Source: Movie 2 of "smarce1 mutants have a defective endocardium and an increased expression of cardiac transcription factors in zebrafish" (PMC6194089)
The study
The authors use CRISPR/Cas9 to make frameshift deletions in zebrafish smarce1, which encodes a subunit of the BAF (SWI/SNF) chromatin-remodelling complexes, and examine what the gene does in embryonic development, mainly in the heart.

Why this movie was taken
It is part of the live imaging of the heart and circulation. The caption says only "Movie 2"; the text cites Movies 1 and 2 together for heartbeat and circulation, and the frames show the rear body and tail of two fish, one above the other, so this is probably the circulation movie. The pair is presumably a normal sibling and a smarce1 homozygous mutant, but nothing says which is which. The view appears to be greyscale transmitted light with no fluorescent marker. For live imaging, embryos were anaesthetised in tricaine and mounted in agarose. Age (possibly about 3-4 days), frame interval and scale are not stated. The text at the top is a screen-recorder watermark; many frames are repeats.

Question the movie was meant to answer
Is there blood flow in the tail of each fish, and does it differ between the two?

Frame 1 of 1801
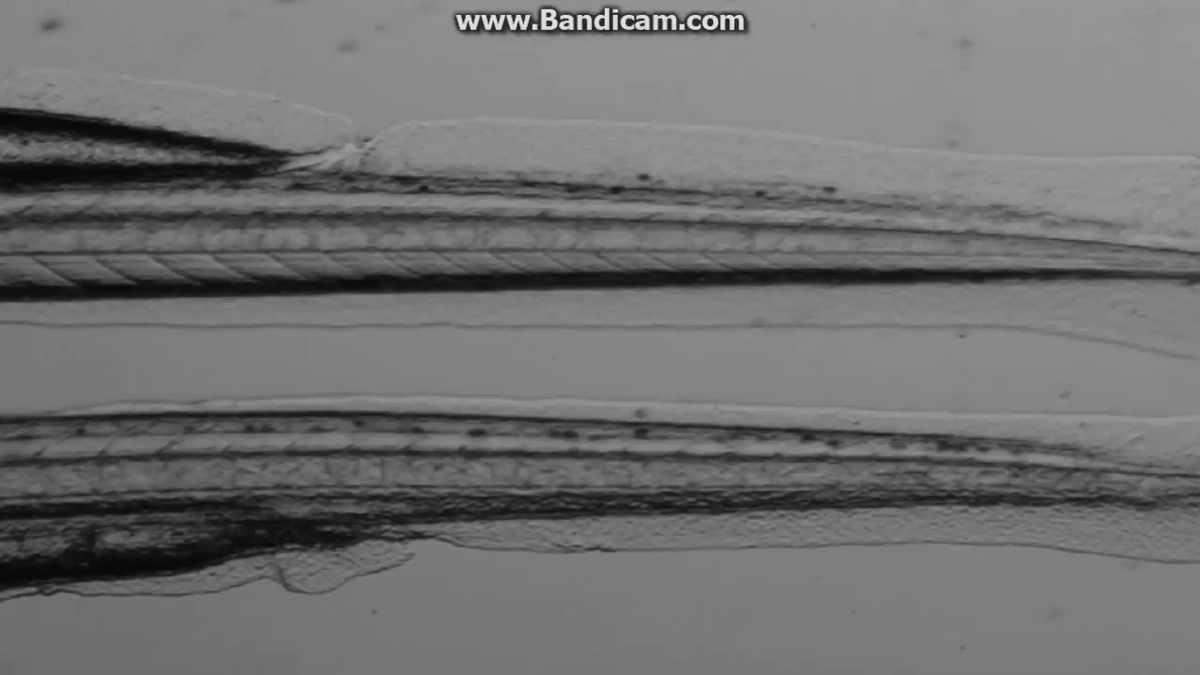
These are the rear trunk and tails of two zebrafish larvae, whose circulation is about to be compared. They lie dorsal side to dorsal side: the gut and vent, marked by the notch in the fin fold, place the belly uppermost in the upper fish and lowermost in the lower one. In each, the notochord stiffens the axis, flanked by segmental muscle whose oblique boundaries are clearest in the upper fish.

In zebrafish generally, the heart, out of view here, drives blood down the dorsal aorta and caudal artery just beneath the notochord. Blood returns through the more ventral caudal vein, while intersegmental vessels serve the muscle. Unlabelled red cells reveal flow by their movement, so the movie can test whether circulation reaches each tail, and how strongly, when BAF complexes may lack Smarce1.

Both tails have formed an axis, muscle and fin folds. The dark, mottled band below the lower fish's notochord and the streaked tissue in the corresponding region of the upper fish probably include the axial vessels, along with pigment. The lower fish's fin fold is narrower and uneven near the vent, which could be a developmental difference or mounting. A single frame cannot separate moving from stalled blood, and neither genotype is given.

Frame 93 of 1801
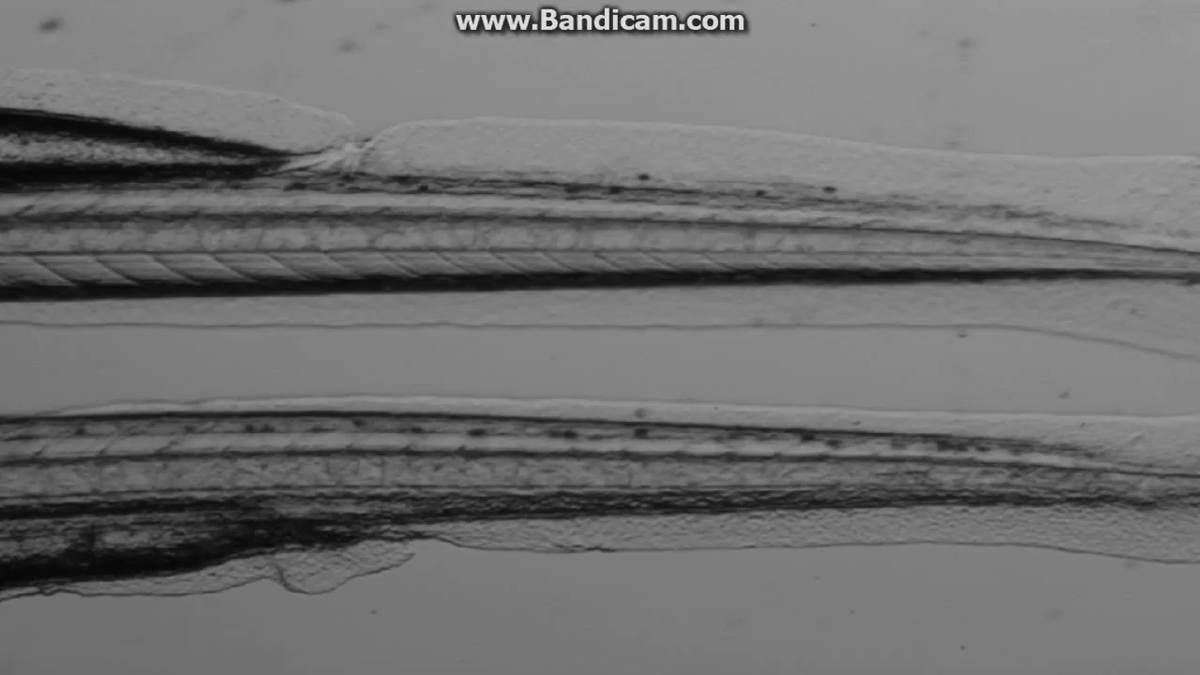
Blood is flowing through the upper fish's tail. Red cells run toward the tail tip in the caudal artery just beneath its notochord and back toward the head in the more ventral caudal vein, while the pigment cells among them and the nearby muscle stay in place. The arterial cells do not move evenly: they surge, then slow, drifting about one muscle segment in the slow phase. That is the pattern expected when each ventricular contraction drives a pulse down the aorta, and in zebrafish embryos the rhythm of caudal flow has been used to count heartbeats (PMC2664803).

The lower fish shows no such stream. Between its notochord and the dark ventral band, separate dark bodies, most likely red cells, only creep tailward along the line of the caudal artery, by a few hundredths of a muscle segment over the whole interval. Its vessel therefore contains blood cells but receives almost no driven flow. The contrast is strong, though it does not yet show whether the heart, the vessels or blood pressure is at fault.

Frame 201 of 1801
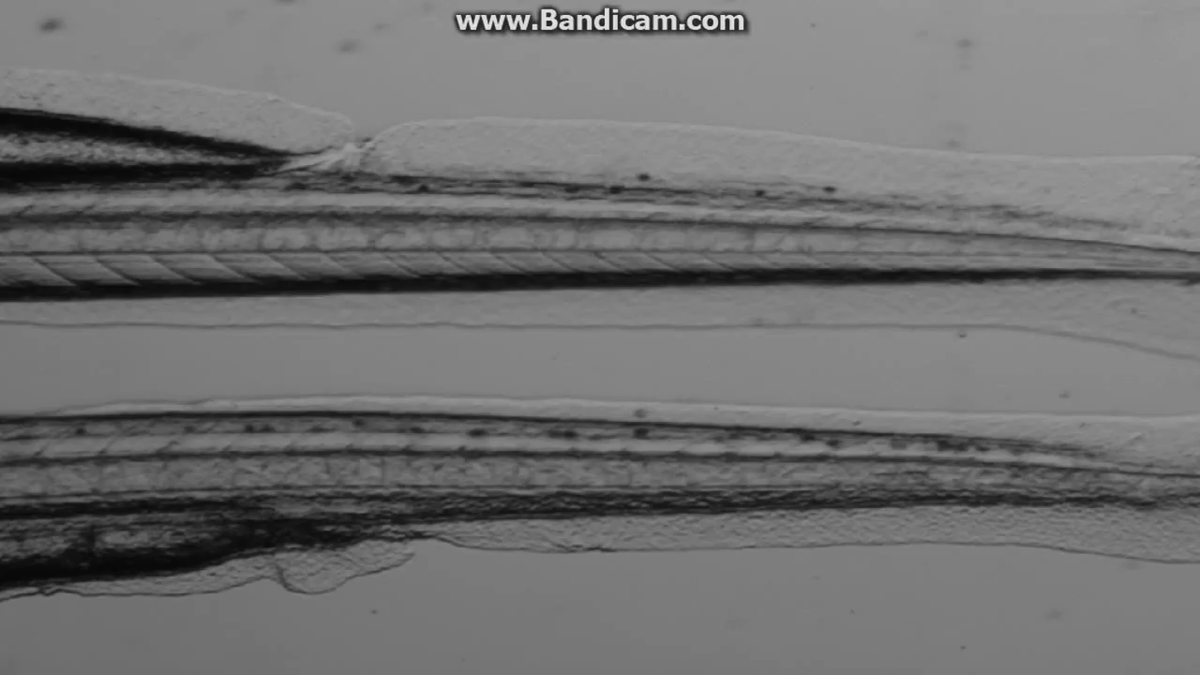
The upper fish's heart keeps driving blood through its tail. Two arterial surges pass, about 80 to 90 frames apart, and after each one the red cells slow before the next, while the caudal vein carries cells back toward the head. Red cells also pass through the narrow intersegmental vessels between the muscle segments, so perfusion reaches the muscle and not only the main trunk vessels.

In the lower fish, the dark cells along the artery creep on by only a small fraction of a segment, and nothing moves in its intersegmental spaces. The muscle segments, notochord and pigment cells of both fish hold their positions. That fits the tricaine, which blocks voltage-gated sodium channels and generally spares the heartbeat at imaging doses. Both fish share the mount and presumably the anaesthetic, so anaesthesia alone is an unlikely reason for one tail to be well perfused and the other nearly stagnant.

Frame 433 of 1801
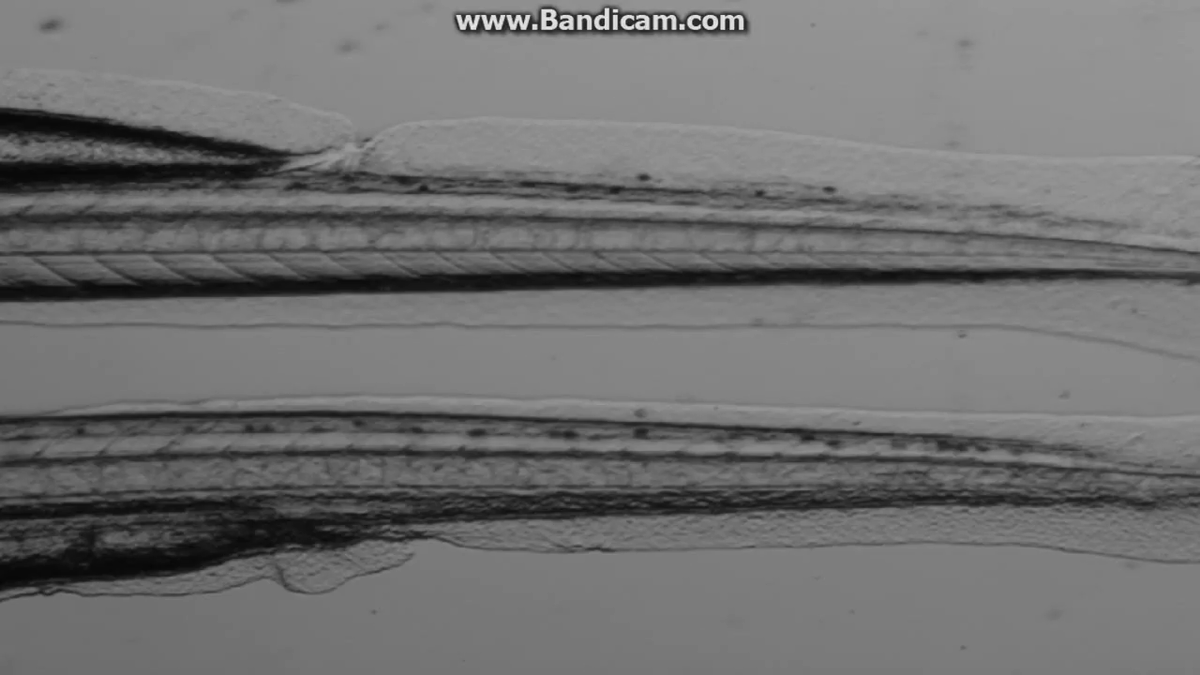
Circulation continues in the upper fish and stays nearly still in the lower one. The upper caudal artery keeps carrying red cells tailward in repeated surges and the vein returns them. Near the start of the stretch both fish freeze together for about 24 frames; the whole picture is repeated there, so this is not a pause in the heartbeat.

In the lower fish, the dark bodies just ventral to the notochord advance toward the tail tip at a slow, even rate, less than a tenth of a muscle segment over this interval. They keep their spacing, as cells carried together by residual fluid movement would. Even the slow phase of the upper fish's arterial flow is about thirty times faster.

The lower fish's intact tissues do not argue against this: muscle segments, notochord and fin folds keep their form, and zebrafish embryos can survive for several days without circulation (PMC7554775).

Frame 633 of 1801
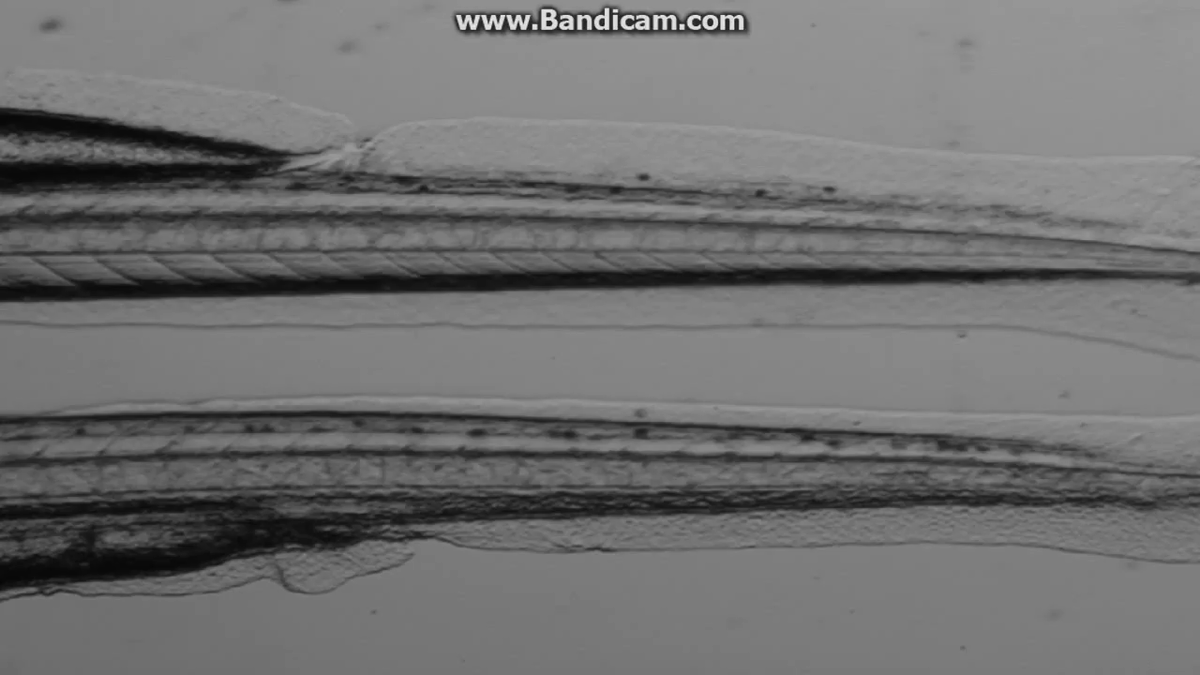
The upper fish's tail shows balanced flow. Arterial surges bring red cells tailward and the caudal vein removes them headward, so the vessels neither fill nor empty although their contents are replaced continually.

The lower fish's vessels also neither pool nor drain, but for a different reason: almost nothing passes through them. Its arterial cells creep tailward, while faint texture in the more ventral band, where the vein lies, creeps the other way, toward the head, more slowly still. Opposite drift in neighbouring vessels is what a barely driven artery-to-vein circuit would produce, and it is not what body drift would give, since the notochord and dorsal melanophores stay fixed. The pathway from artery to vein is therefore probably open in the lower fish, which makes weak pumping a better explanation than a blocked or missing vessel, though partial obstruction elsewhere cannot be excluded.

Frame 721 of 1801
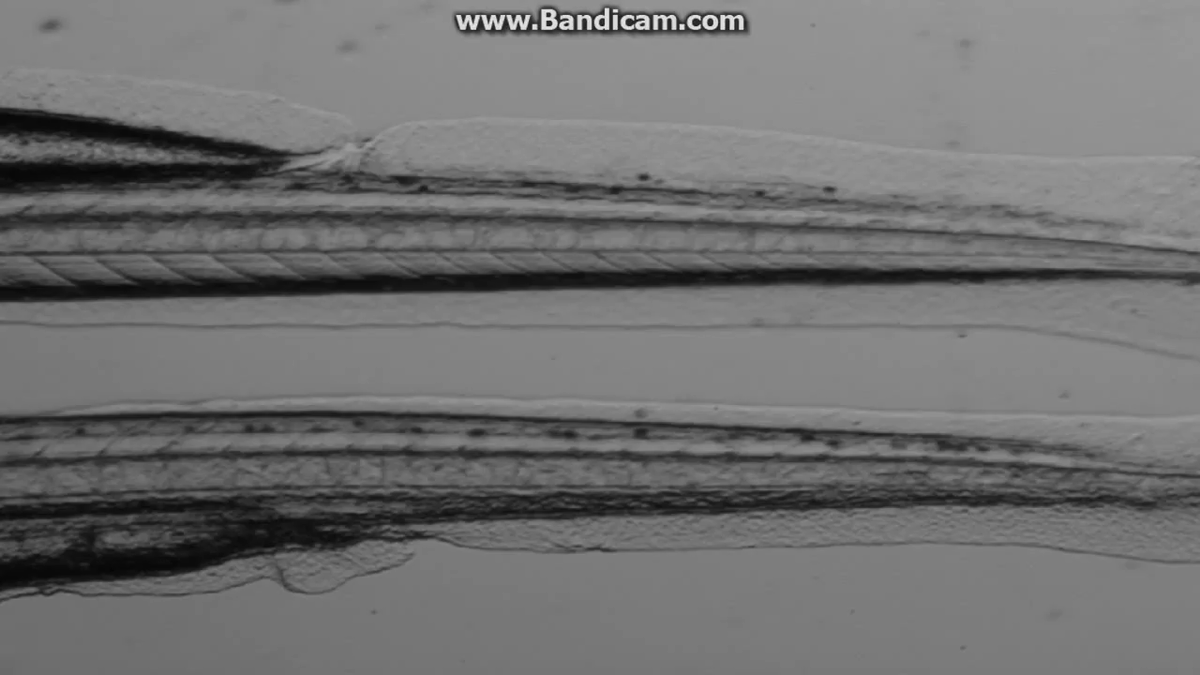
Red cells keep streaming through the upper fish's tail, tailward in the artery and headward in the vein. A dark mark beside a pigment spot nearer the vent deepens at the end of the interval. It lies in a narrow ventral channel of the venous bed along which cells are moving headward, while the adjacent melanophore hardly changes. Red cells passing or briefly pausing there probably cause the mark to come and go.

The lower fish's arterial cells continue their slow creep toward the tail tip, by only about two hundredths of a muscle segment. The sharply outlined pigment cells on its dorsal side stay put, which marks them as resident melanophores rather than blood. Melanophores can disperse or gather their melanin over minutes, but these show no such change, so pigment is not hiding the vessels any more than before. The two fish clearly differ in perfusion.

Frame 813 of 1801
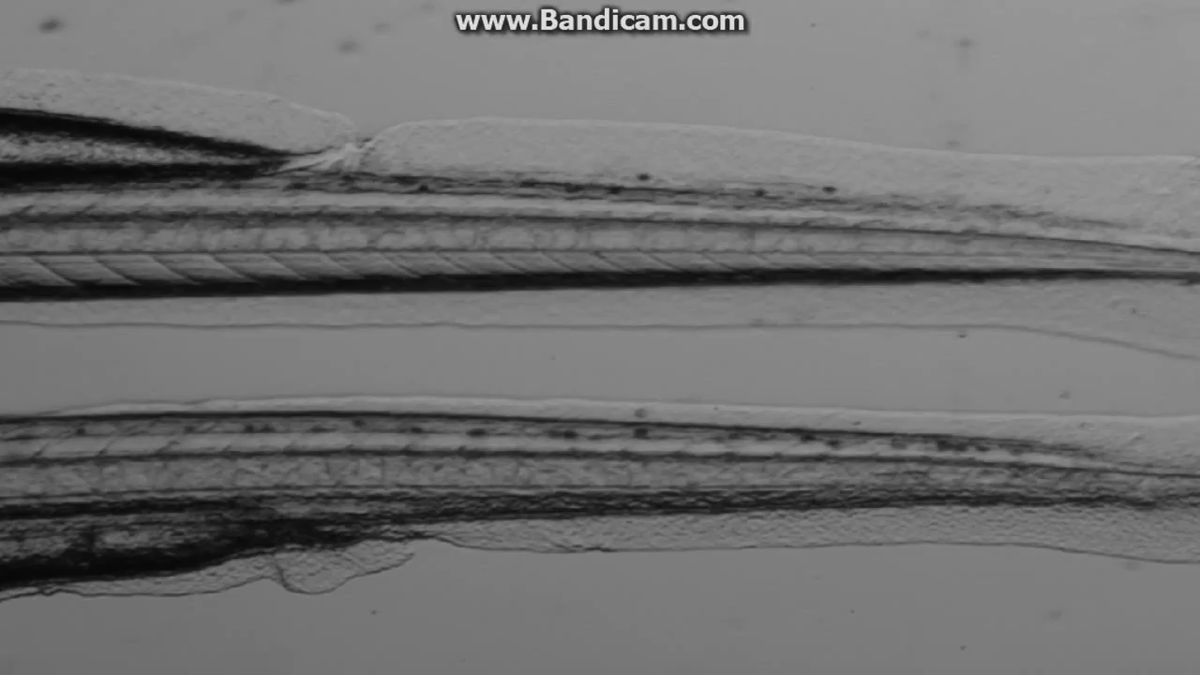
The upper fish's circulation continues in surges, with arterial cells moving tailward. The seeming standstill of about 20 frames midway affects the whole picture, so it is a repeated image rather than a missed heartbeat. The dark mark beside the pigment spot nearer the vent becomes fainter than at the start, as expected where red cells pass through a narrow venous channel. The round spots themselves remain fixed and are melanophores.

The lower fish's artery still holds separate dark cells that barely advance. Because they can be seen against the surrounding tissue, pigment does not hide this vessel completely, and a stream like the upper fish's would have been evident there. The lower fish's weak perfusion is therefore real and not just a matter of visibility, although some deeper or more ventral channels remain covered.

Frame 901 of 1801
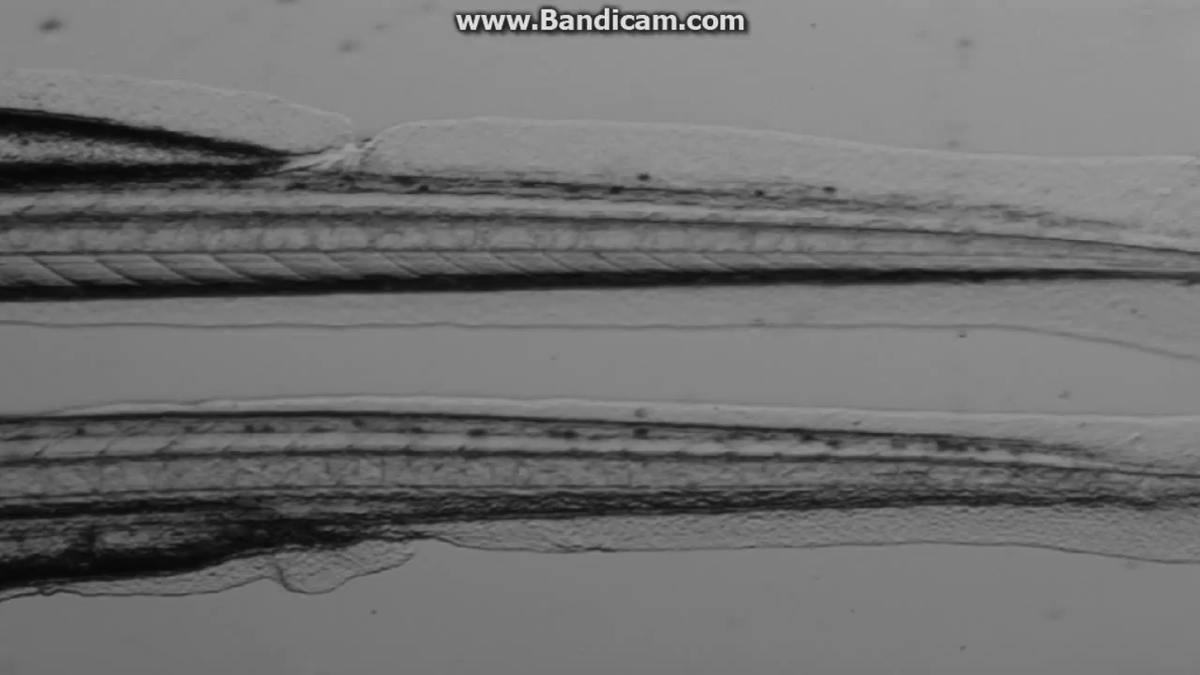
In the upper fish, blood reaches the end of the circuit. The changing texture toward the tail tip, where the caudal artery and vein converge, is red cells passing from one to the other, and it continues throughout the interval while the tissue beside it stays still. Moving cells in the artery, the terminal turn and the vein make a complete loop. The dark spots just ahead of it hold their positions, as melanophores should.

The corresponding region of the lower fish shows no comparable traffic. Its arterial cells creep tailward by about two hundredths of a muscle segment, so its vessel contents are hardly exchanged. Some cells far along the tail show that blood entered these vessels, presumably when flow was better or through long accumulation of the same slow drift.

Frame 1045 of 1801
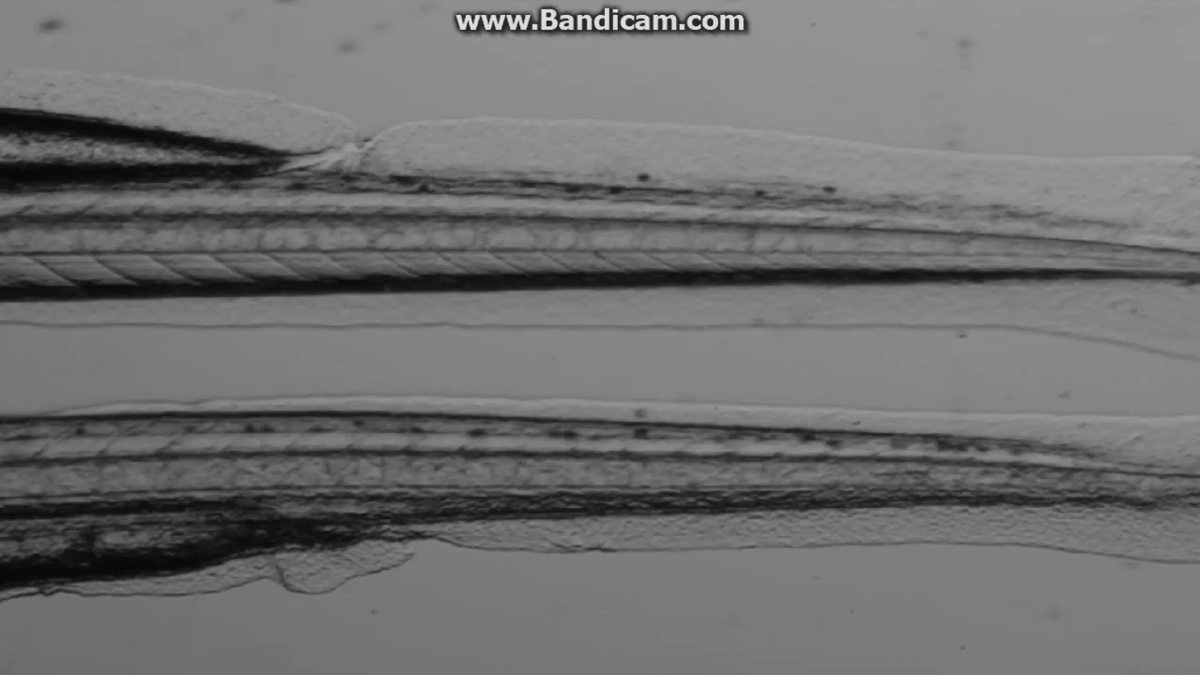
The upper fish's caudal artery delivers repeated surges of red cells toward the tail tip, and the vein returns them. The dark dash beside a fixed pigment spot nearer the vent becomes distinct and then varies again. It sits in a small venous channel with headward traffic, so cells passing through, or pausing there, explain it better than another melanophore would. The boundaries of the notochord's vacuolated cells also sharpen at times; the notochord has no blood vessels, so that part is image refresh, but it is far weaker than the change along the vessels.

In the lower fish, the arterial cells keep moving slowly and in order toward the tail tip, about four hundredths of a segment here. Such slow, shared movement suggests a small residual pressure gradient rather than cells wandering independently.

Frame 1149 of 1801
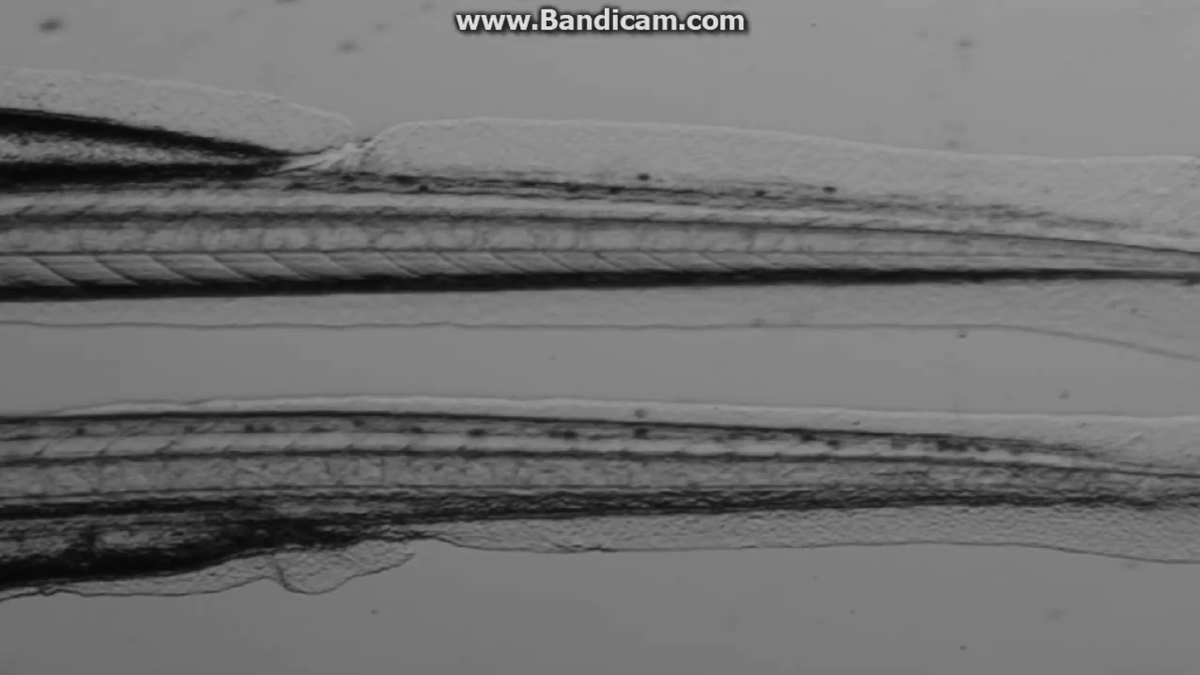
Blood perfuses the upper fish's muscle as well as its trunk vessels. Cells pass through most of its intersegmental vessels, and in the tail several neighbouring vessels alternate in direction: some carry cells dorsally away from the artery, others ventrally back to the vein. That is the usual arrangement of arterial and venous intersegmental vessels joined dorsally by a longitudinal vessel (PMC10721208). The artery continues to surge meanwhile, and the dash in the ventral venous channel fades and deepens with passing cells.

The lower fish's intersegmental spaces, which lie away from the dense ventral pigment, show no moving cells at all. Single cells are resolved in the upper fish at the same magnification, so their absence below reflects a lack of passing red cells rather than a lack of resolution. Plasma moving without cells would be invisible. The main artery's cells still only creep tailward.

